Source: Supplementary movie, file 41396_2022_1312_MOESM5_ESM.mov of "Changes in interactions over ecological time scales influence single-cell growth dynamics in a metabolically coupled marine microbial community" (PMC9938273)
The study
The authors study a two-species marine bacterial community supplied with chitin oligomers: Vibrio natriegens, which degrades chitin (the degrader), and Alteromonas macleodii, which cannot and lives on the degrader's by-products (the cross-feeder). Medium from a stirred batch culture is pumped through a microfluidic chip, so cells in the chip experience the changing batch environment but cannot alter it.

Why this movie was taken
It is one of four chip and batch combinations. Wild-type V. natriegens sits in a mother machine growth channel (25 × 1.4 × 1.26 µm) fed by a batch culture of V. natriegens alone in minimal medium with 0.1% chitopentaose; the comparison is a batch containing both species. Phase contrast, 100× objective, no fluorescent marker, room temperature. One panel, cropped to one channel; one frame every 5 min; printed clock in h:min, 00:00 to 39:50. No scale bar.

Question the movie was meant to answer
How do the growth, size and division of degrader cells behave over time when they are fed by a culture of their own species only?

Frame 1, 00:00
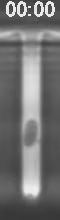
A single *Vibrio natriegens* cell sits in a dead-end growth channel, living on medium that a separate batch culture of its own species is modifying. The channel's open mouth meets the feeding channel, and nutrients and wastes diffuse between that flow and the cell. In chitin-degrading vibrios generally, enzymes outside the cytoplasm cut chitin oligomers into GlcNAc and short oligomers. The cells import these for carbon, nitrogen and energy, and they excrete by-products such as acetate and ammonium.

As the batch grows, the chip cell should meet first abundant chitopentaose, then breakdown products, then depleted medium loaded with by-products. No cross-feeder is there to remove them. Because the chip cell cannot alter the batch, its elongation, size at division and survival report how the degrader responds to that changing environment.

At the start, the cell is a short, plump ovoid roughly twice as long as it is wide. It shows no constriction, so it is not visibly dividing. Its evenly phase-dark body suggests intact, dense cytoplasm. It lies alone partway down the channel, with no packed lineage to push it, and does not fill the width. The short form would fit a newborn or a nutrient-limited cell before growth resumes, but one frame cannot show whether it is growing.

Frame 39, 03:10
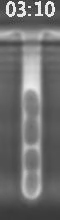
The degrader leaves a slow start and enters fast growth, so the medium now supplies usable carbon and nitrogen. The founder lengthens by only about a tenth in the first half hour and takes about 2 h to double. It pinches at mid-cell by 02:05 and is two separate cells by 02:40. Total lineage length then grows by about 75% between 02:05 and 03:10, a doubling time near 1.3 h, so growth per unit length has sped up about twofold. Each daughter appears about 1.5 times the founder's starting length and already has a central waist at 03:10.

This favours the earlier idea of a nutrient-limited cell resuming growth. The founder was probably rebuilding ribosomes and chitin-oligomer uptake, while batch enzymes may also have been releasing more GlcNAc. In many bacteria, faster growth brings larger cells, which fits the longer daughters. The mid-cell waists presumably mark FtsZ-guided septation, nearly synchronous in the sisters; whether either septum has closed is unclear. The lineage now reaches the closed end, so further growth must push cells toward the mouth.

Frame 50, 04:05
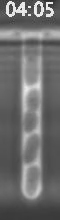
The degrader lineage keeps growing and reaches the channel mouth. Both septa of the nearly synchronous sisters have evidently closed, since four distinct cells are separated by 03:30. One then makes the next division: the cell second from the mouth lengthens, pinches at mid-cell by 03:55, and is two rounded, nearly separate halves at 04:05. Its relatives show no clear waist, so synchrony is fading, as small differences in birth size and growth would predict.

Growth is uneven between cells. From 03:20 the cell that divides gains nearly 40% in length and the outermost at least a quarter before the mouth obscures it, while the two inner cells gain roughly a fifth to a quarter. Neighbours may be consuming nutrients before they diffuse inward, but the closed-end cell does no worse than the cell outside it, so inherited differences in size or physiology explain this at least as well. Lineage extension also slows after 03:30, although tilting of the middle cells shortens the stack. That tilt probably reflects compression of slim cells as elongation pushes everything outward. The outermost cell now abuts the feeding channel, where flow could remove descendants.

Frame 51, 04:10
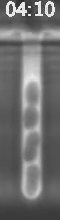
The lineage loses its outermost cell, the one that had reached the channel mouth, within a single 5-min interval. It leaves no ghost or fragment behind, so removal into the feeding channel, by flow or by swimming, is more likely than death in place. *V. natriegens* can swim with a polar flagellum, but these frames cannot separate the two. Either way, total cell length in the channel now under-reports growth, which has to be followed in individual cells.

The four remaining cells look intact and evenly dense. The newly divided sisters stay closely apposed and shift slightly mouthward, extending the remaining stack by about 5%. That is compatible with continued growth, though some of it may be loosening after their neighbour left.

The next cell inward stays tilted even with the outer neighbour gone. This weakens my earlier idea that compression causes the tilt; a cell narrower than the channel can simply lie at an angle. The remaining cells also now have one fewer competitor between them and the medium.

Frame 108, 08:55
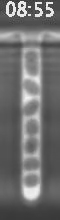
The degrader keeps growing, but its cell cycle slows and it becomes smaller. The two closed-end cells divide first, giving four short cells by 05:00, while the mouthward sisters lengthen by about 35%. The inner quartet's next divisions fall between 06:45 and 08:55, so their cycle takes roughly 2–4 h, against about an hour earlier. Their daughters are smaller again, nearly as wide as long, so the cells now also divide at a shorter length.

Eight divisions and five losses at the mouth, the last at 08:50, leave seven cells, so count and stack length hide the slowdown. Bacteria generally shrink as growth slows. The batch has probably consumed its richest chitin products, although accumulating acetate could also slow growth. The outermost cell remains the longest, which favours a nutrient gradient along the channel, yet position alone need not explain the general shrinkage.

The stack leaves the closed end from 07:15 to 07:30 and again at 08:50, so cells slide as well as being pushed by growth.

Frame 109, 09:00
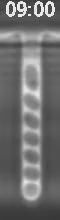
The degrader lineage slides back to the closed end without visible growth or loss. The same seven cells remain in order; the outermost retreats by about half its own length, and the innermost now fills the gap that had opened behind it. Growth would push cells toward the mouth, so this inward move needs another cause, probably a small pressure or flow disturbance, though swimming could contribute. It supports the earlier view that these small cells are only loosely held.

The newest sister pair completes its parting: still end to end at 08:55, the two turn crosswise and a clear gap opens between them, so their septum has closed. This turn, together with closer packing and the third cell from the mouth swinging to its neighbours' tilt, shortens the stack by about 4%; the cells do not visibly shrink. At a 2–4 h cycle, five minutes of elongation would be only 1–3%, too little to resolve here.

The innermost cell looks paler, but the optics of the closed end could cause that, so I would not call it lysis. Retreat probably lowers the immediate risk of washout for the outermost cell, while small nutrients should still diffuse this short extra distance quickly.

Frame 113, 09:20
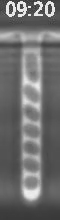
The degrader lineage continues its slow growth without dividing, and all seven cells remain. The outermost cell lengthens by roughly a tenth with no clear waist, while its shorter relatives barely change. The whole stack is about 4% longer, and most of that gain is already present at 09:15, when the cells again rest at the closed end. That suggests some real elongation, at or below the slow end of the earlier 2–4 h cycle estimate, although packing and tilt could account for part of it.

The larger movement is passive or swimming-driven. The cells drift mouthward until 09:10, return inward by 09:15, then move out together by 09:20, leaving a gap behind them. Growth cannot reverse like this, so small pressure changes are likely, with flagellar motion possible.

The innermost cell looks as dense as its neighbours once away from the closed end, which supports the optical explanation for its earlier paleness and argues against lysis. Sliding brings the outermost cell closer to washout, but it is retained.

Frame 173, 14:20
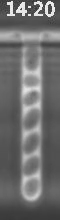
The degrader lineage keeps growing, but its growth fades and only its mouthward members divide. The long outermost cell is gone by 09:45, probably washed out or swum away. At 09:50 the remaining six scatter briefly, one reaching the mouth and a gap longer than a cell opening near the closed end, and by 09:55 they have regrouped, so a short disturbance acts on loose cells. The new outermost cell lengthens and divides by 11:45, and one daughter is lost at 12:10. Its inner neighbour then divides by 13:30 into two short cells. Two divisions and two losses thus leave the count at seven.

The inner cells do not divide. The three just inside the newest sisters occupy up to 1.4 times their 09:20 length of channel, but partly by turning lengthwise; their image area rises by about 30–45%, most of it before 11:50, so the earlier shrinkage has not continued. Growth without division suggests a cycle now exceeding 5 h, probably from substrate depletion or by-products, and a mouthward nutrient advantage remains plausible.

The new sisters differ: the inner carries a dark spot already present in its mother, the outer is paler, though both gain a similar few per cent. Similar spots appear in the outermost cell, so they are not peculiar to one branch. They may be storage inclusions or protein aggregates, but phase contrast cannot identify them.

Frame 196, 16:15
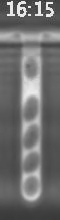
The degrader lineage grows slowly without dividing, and it shrinks in number through loss at the mouth, not visible death. The outer four cells edge mouthward until 15:35 and the paler sister extends by about a quarter, some of it from tilting, so it was not arrested. The next three cells inward gain about 5–10% in area over the same 75 minutes. At 15:40 the outermost cell is missing, and by 15:45 the paler sister has gone too, both without remnants, probably washed out or swum away, leaving five.

The spotted sister, its dark spot still present, then drifts mouthward and opens a gap behind it, so it is not being pushed by growth. The remaining tilted cells turn more lengthwise once the outer two leave, which revives crowding as a contributor to tilt, discounted at 04:10. Reorientation cannot explain all of their extension, because their area is also up by about 10–17% since 14:20. That would correspond to a doubling time of roughly 9–14 h.

Even the cells nearest the medium do not divide, which fits depleted substrate or by-product inhibition in the batch.

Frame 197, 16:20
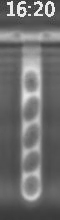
The outermost degrader cell slides back inward, again independently of growth, while the lineage shows no measurable elongation, division or loss. The spotted cell retreats by roughly two-thirds of its length and nearly closes the gap to its neighbour, whereas the four inner cells keep the same places, sizes and tilts.

Because only this cell moves, it is evidently free of its relatives and not held by the walls. Brownian motion alone could carry a loose, micron-sized cell this far in 5 min, so I should have listed it beside pressure changes and swimming as a cause of earlier sliding.

The dark spot is no longer distinct near one side of the mouthward end; a fainter dark patch lies near mid-cell. The cell has probably rolled or turned, or shifted in focus, so this need not mean that an inclusion moved or was consumed. Its intact outline gives no sign of lysis.

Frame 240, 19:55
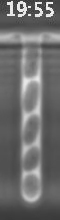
The degrader lineage keeps growing slowly and still does not divide: the same five cells remain, with no loss and no clear waist. Every cell grows. The second and third cells from the mouth gain roughly 25% in length, the fourth about 13%, and even the closed-end cell lengthens by about 12% and also fills out in width. The outermost lengthens too, by about 15% by 18:10, before the mouth hides its far end. Elongation is steady and the cells stay tilted, so reorientation explains only part of it. Unlike the earlier sliding, this outward movement is sustained and largely growth-driven.

The faster cells would need about 10 h to double. The faster growth of the mouthward cells fits a nutrient advantage near the mouth, but the closed-end cell keeps pace with its neighbour, so inherited differences remain equally possible. These cells are longer than those that divided around 08:55 despite growing more slowly, so slow growth alone does not set division size here. Division may be delayed while cells use leftover oligomers or reassimilate acetate.

The outermost cell's dark spot is distinct again until 18:45, then blurs as the cell nears the mouth, consistent with turning or focus changes rather than consumption.

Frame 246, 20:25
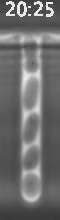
The degrader lineage keeps elongating slowly, and its outermost cell may be starting the first division since about 13:30. That cell shows paired side indentations near its middle, clearest from 20:15 to 20:25, which would fit a septum forming. Optical fringes at the channel mouth cross the same place, so I would not yet call it a division. If real, it would mean division was delayed until the cell grew longer, not abolished.

All five cells remain. The second cell from the mouth lengthens by roughly 4–5%, slightly more than a 10 h doubling time predicts, while the inner three change too little to resolve. The stack creeps outward, then the two mouthward cells shift faster from 20:15, and the gap between them widens, so sliding adds to growth and brings the outermost cell closer to loss.

Its dark spot persists and becomes sharp at 20:25, supporting turning or focus changes over consumption.

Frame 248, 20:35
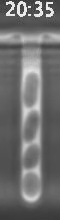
The degrader lineage loses its outermost cell to the feeding channel, leaving four. At 20:30 this cell lies halfway out, one end in the feeding channel and the other still in the mouth; by 20:35 it is gone. Its inner end moves outward by nearly half a cell length in the first 5 min, far faster than a 10 h doubling could drive, so drag from the flow, swimming or diffusion must have carried it. Because it leaves dark and intact, this loss is export rather than lysis, which supports the same reading of earlier disappearances.

The possible septum stays unresolved. A paler, narrower middle persists as the cell moves, but at 20:30 it again coincides with the mouth's fringes, so I still cannot count a division.

The remaining cells show no clear waist. The new outermost cell straightens and appears about 5% longer, too much for ten minutes of growth at that rate, so reorientation probably contributes. It now has the most direct access to the medium.

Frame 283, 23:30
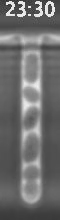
The degrader lineage resumes dividing after about eight hours without a confirmed division, so the pause was a long delay, not an arrest. The outermost cell pinches at mid-cell by 21:05 and is two cells by 21:35. The next cell inward pinches by 22:30 and has separated by 23:00. The closed-end cell has a waist by 23:00 and a deep constriction at 23:30, though closure is uncertain. The outer newborn moves into the mouth and is gone at 23:20, probably exported.

Growth remains slow but is faster than the 10 h or more of the preceding hours. The second and closed-end cells each add about 30% before or through division, roughly a 7–8 h doubling; their neighbour, still undivided, adds about 20%. That the closed-end cell matches a cell much nearer the mouth weakens a simple nutrient gradient and favours a channel-wide improvement or inherited timing. Growing slowly, these cells probably just took hours to reach division readiness; use of leftover oligomers or acetate could sustain this, but is not visible here. Acetate can support growth of another vibrio, V. vulnificus, through acetyl-CoA synthetase (PMC4409781).

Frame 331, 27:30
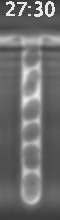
The degrader lineage's revival continues and its growth quickens modestly. The closed-end cell completes its septum by 24:10. Its neighbour, the last undivided survivor from 20:35, splits into two short cells by about 25:00, so division resumes all along the channel.

The third cell from the mouth at 23:30, born around 23:00, lengthens by about half by 26:10. It constricts near the mouth and is two cells by 26:40, just after the cell outside it leaves at 26:30. That implies a cycle near 4 h, faster than the rates seen up to 23:30. The outermost cell had also gone at 24:20, so losses hide division and six cells remain.

The two closed-end sisters both grow at roughly a 6–7 h doubling, and the newest inner sisters elongate less. This further weakens a simple mouthward advantage and suggests an improved medium with individual variation on top. Renewed use of excreted acetate or late-released GlcNAc is possible but untested here. The dark patches in the dividing cell could be inclusions or uneven cytoplasm.

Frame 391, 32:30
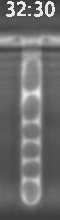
The degrader's revival ends its divisions near the closed end, passes through a near-standstill, and then breaks into renewed growth. A closed-end sister divides by 28:20 and the other by 29:10, giving cycles of about 4–5 h since their septa closed near 24:10. Their four daughters start almost as wide as long and add only 6–9% in length, plus a little width, by 31:40. The other inner pair, born by 25:00, enlarges gradually without visible division for over 7 h, and both now match or exceed the length of the cell that divided by 28:20. Division timing and size are therefore not uniform even in shared medium, suggesting inherited differences or unequal access to nutrients.

One cell leaves the mouth at 27:55. The next straddles it by 31:40 and is gone at 32:30, again fitting export, so six remain.

From about 32:10 every cell starts to enlarge faster. Even the four nearest the closed end, which cannot gain by straightening, lengthen about 5–6% and widen within 20 minutes, more than most managed in the previous two hours. The two mouthward cells gain 15–20% in area since 31:40 and look paler, perhaps from diluted cytoplasm, although optics near the mouth may contribute. A near-simultaneous change along the whole channel points to the shared medium rather than to individual timing.

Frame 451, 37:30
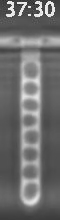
The degrader lineage passes through a brief growth burst, divides to spend that gained length, then stops. Between 32:10 and 33:20 the four inner cells add about 40% in total length and also widen, with a doubling time near 1.7 h at the peak, then gain only slightly more by 34:10. All four divide: the mouthward one by 33:45, the two nearest the closed end by 34:30, and the last by 35:50. Their neighbour toward the mouth divides by 33:20, and its surviving daughter probably divides again in the mouth. With about four losses there, the last at 36:05, eight cells remain.

The retained size argues against temporary swelling. Because septation outlasts elongation, most daughters end nearly round. Such reductive division is typical of bacteria entering starvation. A growth model supported by E. coli data likewise predicts that cells favour biomass over division when nutrients rise, then division over growth when they fall (PMC10163005). From 36:40 sizes and positions hold steady, without lysis. The burst probably reflects a short-lived supply, perhaps reassimilated acetate or carbon released by batch cells, followed by its exhaustion; a medium disturbance remains possible.

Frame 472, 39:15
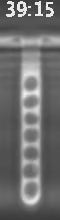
The degrader lineage stays in stasis: no cell divides or shows a clear waist, and the burst's small daughters persist. This supports the idea that the supply behind the burst is exhausted. It need not mean that all carbon is gone: in the companion movie, an A. macleodii cell fed by a V. natriegens culture still lengthens and divides at these hours. The outermost cell leaves at 37:50 without a remnant, so seven remain. It had been inside the mouth, and the cells behind it barely moved, so growth did not push it out; diffusion, swimming or a flow disturbance probably did.

The vacated space is not refilled. At 38:15 the two outer cells jump mouthward and are back by 38:20; the outermost drifts out again by 39:00, then partly returns. Its outline varies as it turns, but its size shows no sustained gain, so an ovoid cell changing orientation explains this better than growth. Its neighbour also changes tilt.

The second cell from the closed end gradually acquires a paler side. The patch's inner edge becomes straight and square-cornered, as video compression can produce, so I would not read it as a cell structure. All outlines remain intact and dark, consistent with starvation survival, although phase contrast cannot establish viability.

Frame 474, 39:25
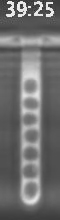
The degrader lineage remains in stasis: all seven cells persist without visible elongation, division or loss. Ten minutes cannot exclude growth at the slow rates seen earlier, but no cell shows a clear waist.

The starved cells are still loose. The outermost one moves inward by about a fifth of its length by 39:20, then stays there. Its neighbour follows and reverses its tilt, while the third and fourth cells shift slightly sideways. The three nearest the closed end hardly move. Such uneven rearrangement fits Brownian jostling, perhaps with a small flow disturbance near the mouth. It does not demonstrate swimming or active metabolism.

All cells look paler at 39:20, but the whole frame brightens for that one exposure and recovers by 39:25, so this is not a change in the cytoplasm. The square-edged pale patch in the second cell from the closed end stays put; persistence cannot turn a possible compression artefact into a cell structure. The intact, dark outlines still give no sign of lysis.

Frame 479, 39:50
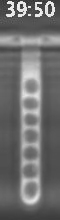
The degrader lineage ends the movie in stasis: the same seven short, nearly round cells remain, with no visible elongation, waist or loss. Sizes have now held for about 3 h, during which even the earlier 10 h doubling would have added over a fifth. Growth has therefore stopped or become far slower than in the earlier lull.

Only loose cells shift. Between 39:35 and 39:40 the third cell from the mouth reverses its tilt while the fourth moves across the channel, so their staggered arrangement becomes straighter. Such local rearrangement without lengthening fits Brownian jostling.

Intact, dark outlines suggest starvation survival, but only fresh nutrients could test viability. Fed by its own species' culture, this lineage grew in an early fast phase and later uneven revivals, then stopped as small cells. Exhaustion of the carbon it can use is probable, but by-product inhibition remains possible.

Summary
*Vibrio natriegens* lives on chitopentaose, which enzymes in chitin-degrading vibrios cut into importable sugars. Here a chip lineage experiences medium altered by a batch of its own species but cannot alter that medium itself. The short founder started slowly, dividing by 02:40, then the lineage grew with a doubling time near 1.3 h. By 08:55 cycles had lengthened to 2–4 h and cells divided at shorter lengths. Growth then faded: no division was confirmed from about 13:30 to 21:30, although all cells kept enlarging slowly (about 10 h doubling at fastest). Division resumed from 21:35, with 4–8 h doublings, up to 29:10. After a near-standstill, growth accelerated along the whole channel at about 32:10; the burst (doubling near 1.7 h at its peak) faded by about 33:30 and ended in divisions by 35:50 that left nearly round cells. From 36:40 they showed no sustained growth or division. Cells left repeatedly through the mouth, so cell count does not measure growth. No lysis was seen. Depletion and temporary resupply of carbon probably drove these phases; by-product inhibition remains possible.

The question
Degrader growth was discontinuous: rapid early, slower and smaller by 09:00, longer cells with delayed division by 19:55, renewed division by 27:30, a late burst, then small non-growing cells through 39:50. Size did not simply track growth rate, since slow-growing cells at 19:55 exceeded the typical length at 09:00. Division sometimes lagged elongation and finally outlasted it.

The movie answers the question clearly for this lineage, but only partly for degraders generally, because one channel cannot separate medium effects from inheritance or chance. In the companion channel fed by a two-species batch, degrader cells also started fast, but the four inner ones changed little after about 20 h and showed neither the revival nor the burst. That fits a cross-feeder removing late resources, but it is one channel against one, and the batch was not measured in either movie.

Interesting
1. The late burst ended in reductive division. It could reflect reassimilated acetate or carbon from dying batch cells. I am confident of the growth, unsure of the source. Its onset along the whole channel, and its absence from the co-culture-fed channel, favour a medium cue. A cross-feeder cell in another companion movie still divided on degrader-culture medium after 37 h, so the final stasis need not mean that all carbon was gone. Synchrony across channels, batch metabolite assays and acetate-uptake mutants in the chip could identify the cue.

2. Division size separated from growth rate. Cells near 20:00 were longer than faster-growing cells that divided around 08:55, and neighbours differed in timing. A model supported by *E. coli* data predicts such decoupling when nutrients change: growth before division on the way up, division before growth on the way down (PMC10163005). Nutrient identity or inherited state could also set division readiness. I am fairly confident of the pattern in this channel. FtsZ and replication reporters, many lineages and fixed defined media would test it.

3. Dark spots appeared in several mouthward cells, one of them visible in a mother and then in one daughter for hours. They could be storage granules or protein aggregates; only their recurrence is reasonably sure. Lipid and polyphosphate dyes, an aggregate reporter and storage mutants could distinguish them, and a final nutrient pulse would test viability of the small resting cells.

